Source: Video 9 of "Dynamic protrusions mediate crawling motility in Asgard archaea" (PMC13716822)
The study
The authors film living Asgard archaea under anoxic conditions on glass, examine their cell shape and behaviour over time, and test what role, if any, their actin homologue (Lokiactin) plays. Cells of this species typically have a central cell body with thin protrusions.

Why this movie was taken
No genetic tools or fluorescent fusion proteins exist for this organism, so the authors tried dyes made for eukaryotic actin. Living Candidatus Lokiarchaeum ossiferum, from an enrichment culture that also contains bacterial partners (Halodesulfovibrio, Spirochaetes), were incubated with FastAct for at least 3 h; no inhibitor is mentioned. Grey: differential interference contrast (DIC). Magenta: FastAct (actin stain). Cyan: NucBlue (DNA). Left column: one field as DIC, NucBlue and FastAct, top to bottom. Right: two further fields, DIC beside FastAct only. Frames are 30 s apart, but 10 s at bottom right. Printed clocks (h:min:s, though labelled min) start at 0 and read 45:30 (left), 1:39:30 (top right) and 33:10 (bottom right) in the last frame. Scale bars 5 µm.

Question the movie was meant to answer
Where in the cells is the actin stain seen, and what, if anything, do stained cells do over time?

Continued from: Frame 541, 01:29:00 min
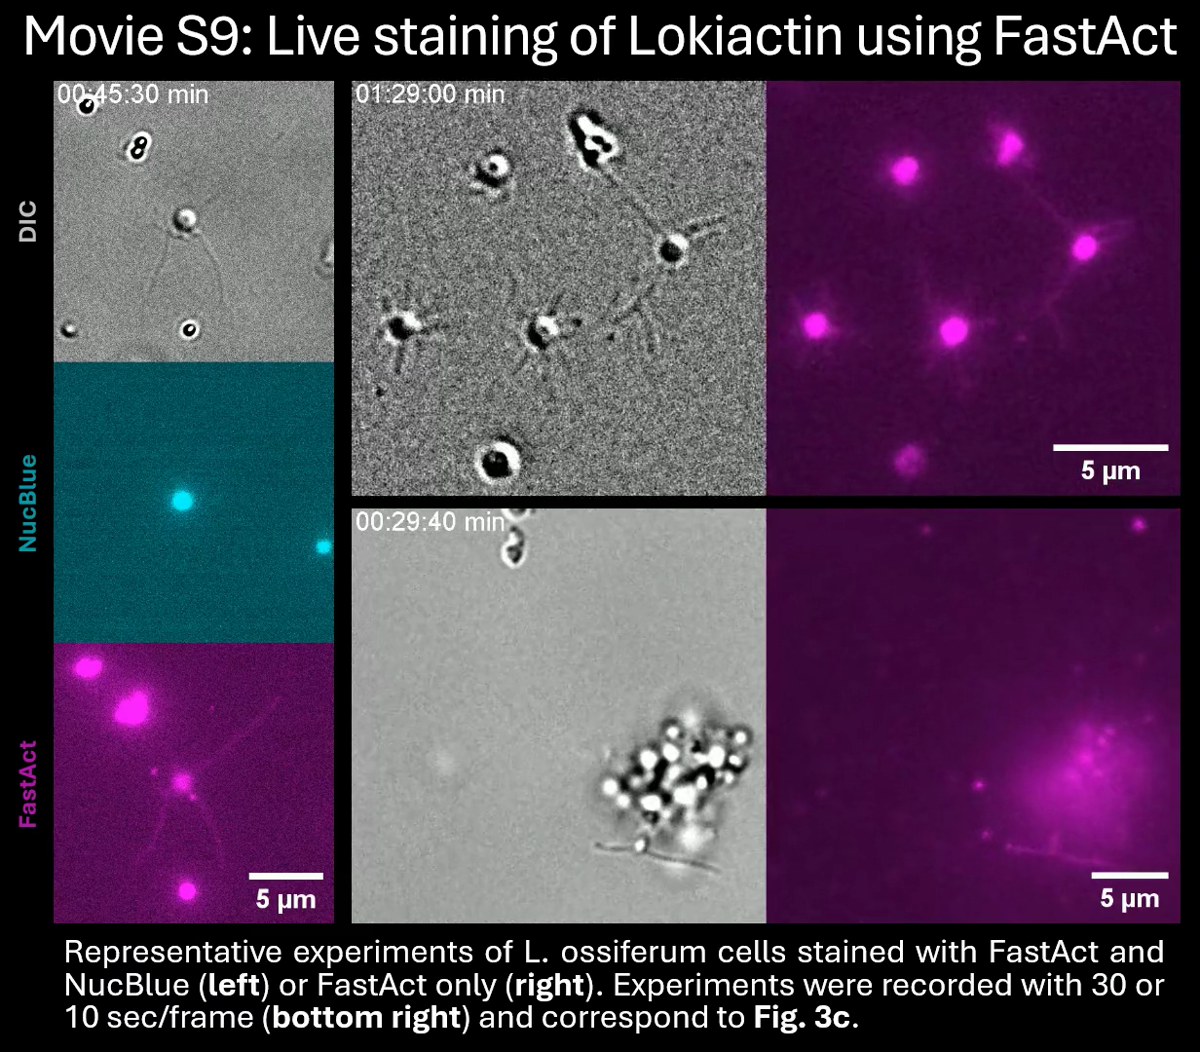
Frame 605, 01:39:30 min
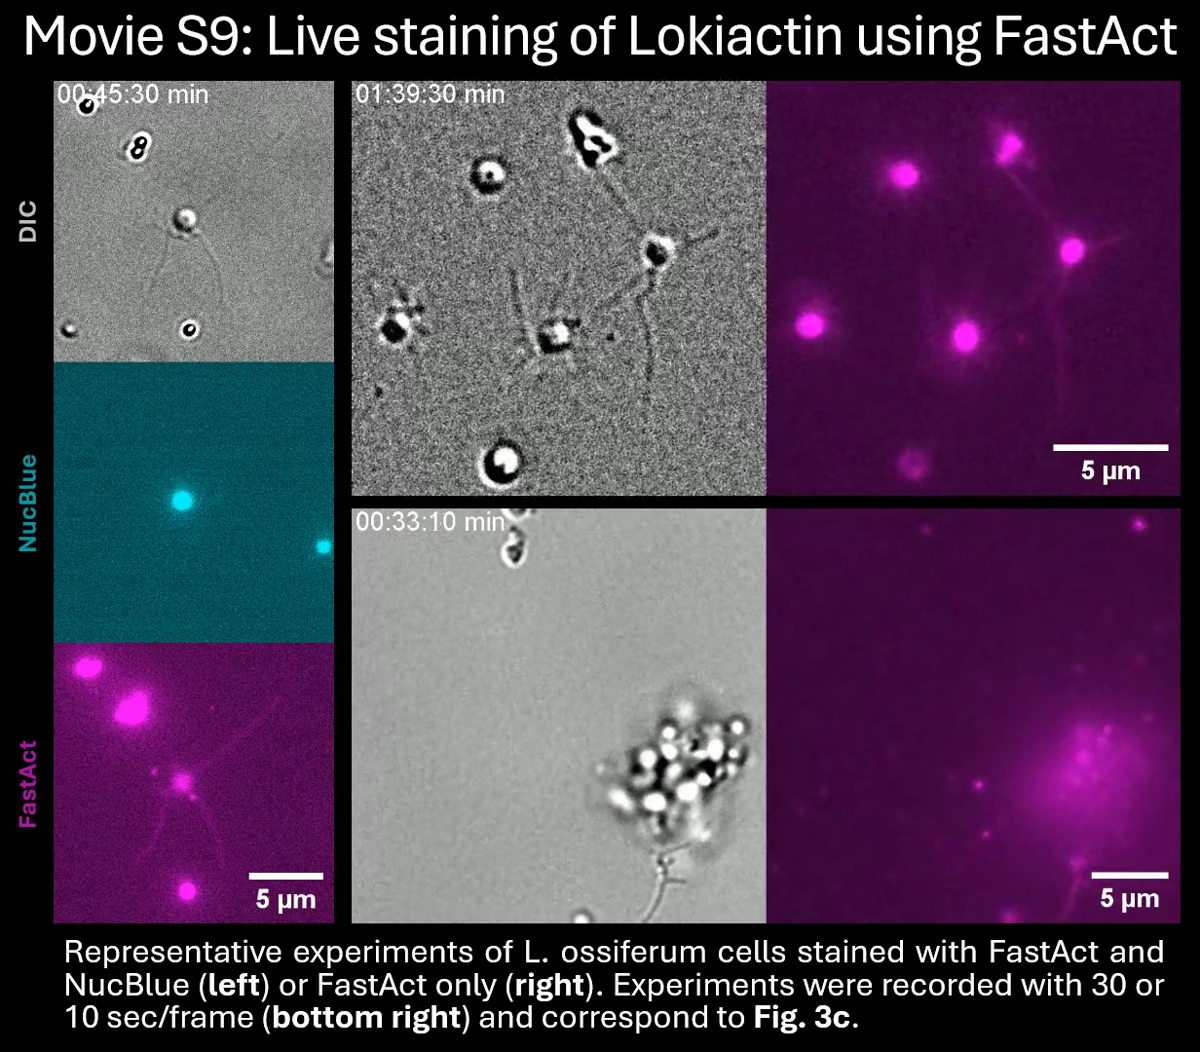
The farthest-right cell in the top-right field now shows a slow, steady arm extension. Its branched fan resolves into one downward arm and one toward its neighbour; the downward reach rises from about 4.5 to 6.5 µm, mostly by 1:36:00, with FastAct along it. The path along the arm also rises, from about 5 to 7 µm, and the part beyond the fork more than doubles with its tip in focus, so straightening of the fan is not enough. Growth at about 0.3 µm per minute, possibly on Lokiactin, fits best. The body shifts about 0.6 µm toward the pair by 1:32:00. The neighbour moves about 0.5 µm toward it only after 1:37:30, as the arms nearly line up again, so simultaneous mutual pulling is unlikely. The strand to the clump persists.

The nearly bodiless cell turns roughly 90°, passing through a blurred, foreshortened shape, which supports tumbling.

Overall, stained cells keep FastAct in bodies and arms and stay flexible for over 1.5 h. Because compact bodies also stain and no inhibitor is used, this movie cannot prove that the dye marks Lokiactin filaments or that they drive movement.

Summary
*Candidatus* Lokiarchaeum ossiferum has a small body and long, thin arms, reported in other work to contain F-actin-like filaments that are probably Lokiactin [PMC9834061]. FastAct stayed in bodies and along arms throughout. In the left field (to 45:30), the NucBlue-stained DNA remained in the body, which shifted by up to 2 µm while its arms rearranged. One arm lengthened slowly until about 27:30, then stopped.

In the top-right field, arms appeared, bent and vanished within minutes, and two lengthened gradually at about 0.3-0.5 µm per minute (10:00-13:30 and 1:29-1:37). The farthest-right cell and its neighbour lined up arms repeatedly, nearly continuously from about 48:30 to 1:26:00, then separated by 1:26:30-1:27:00. Their bodies began about 9 µm apart and ended about 6 µm apart, while the neighbour and the pair's left cell moved farther apart. The farthest-right cell gained a lasting strand to a refractile clump by 1:05, before losing its outward arm by 1:07.

The nearly bodiless cell (bottom right, to 33:10) folded and straightened within 10–40 s, probably by tumbling and flexing. Slower changes may involve growth, retraction or tension.

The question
The movie answers partly. Where the stain is: clearly. FastAct is strongest in bodies and weaker in arms (0:00, 19:30, 29:30, 48:30, 1:39:30), and the left field separates this from DNA confined to the body. Thicker bodies also put more dye in the light path, so brightness does not measure filament density. What cells do: clearly, stained cells keep their arms and change shape for up to 1:39:30 (compare top right at 0:00, 48:30 and 1:39:30). Staining is selective: a DNA-bearing body at the left field's edge and a passing rod show none. Whether the dye marks Lokiactin, or Lokiactin drives movement, is not answered: compact bodies and the aggregate stain too, this movie has no inhibitor or unstained comparison, and passive bending, drift and refocusing explain many changes. In the same study's unstained cells (Supplementary Video 3) an arm extends about 8 µm in 3.5 min, so arm remodelling does not depend on the dye.

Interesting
1. Arms may link and reposition cells. The farthest-right cell's approach came mostly after 1:09, following prolonged arm alignment, a new strand to the clump and loss of its outward arm, and it moved much more than its neighbour. Moderately sure of the movement, unsure of pulling. Test: membrane-dye time-lapse in 3D, laser cutting of a link to look for recoil, and an actin inhibitor validated on Lokiactin.

2. A DIC-dark bead shuttles along the neighbour's arm: about 1.7 to 3.2 µm and back (41:00–48:30), and inward again as the link fails (1:23–1:27). Sure of the motion, unsure whether it is cargo, a moving bulge or overlapping arms. Test: membrane and DNA dyes at a few seconds per frame, then cryo-tomography.

3. The nearly bodiless cell may be an arm network without a normal body, perhaps a shed fragment, and might lack DNA. Sure of the shape; its origin is a guess, since this field has no NucBlue. Test: DNA staining and filming of cells that might shed arms.

4. In the left field, compact bodies stain brightly with FastAct but show no NucBlue, while the DNA-bearing edge body shows the reverse. The first could be dead cells, vesicles or partners taking up dye nonspecifically; the second may be a bacterium. Sure of the pattern, unsure of identity. Test: species-specific FISH, viability dyes, and FastAct on bacteria-only cultures and killed cells, alongside Lokiactin immunostaining.

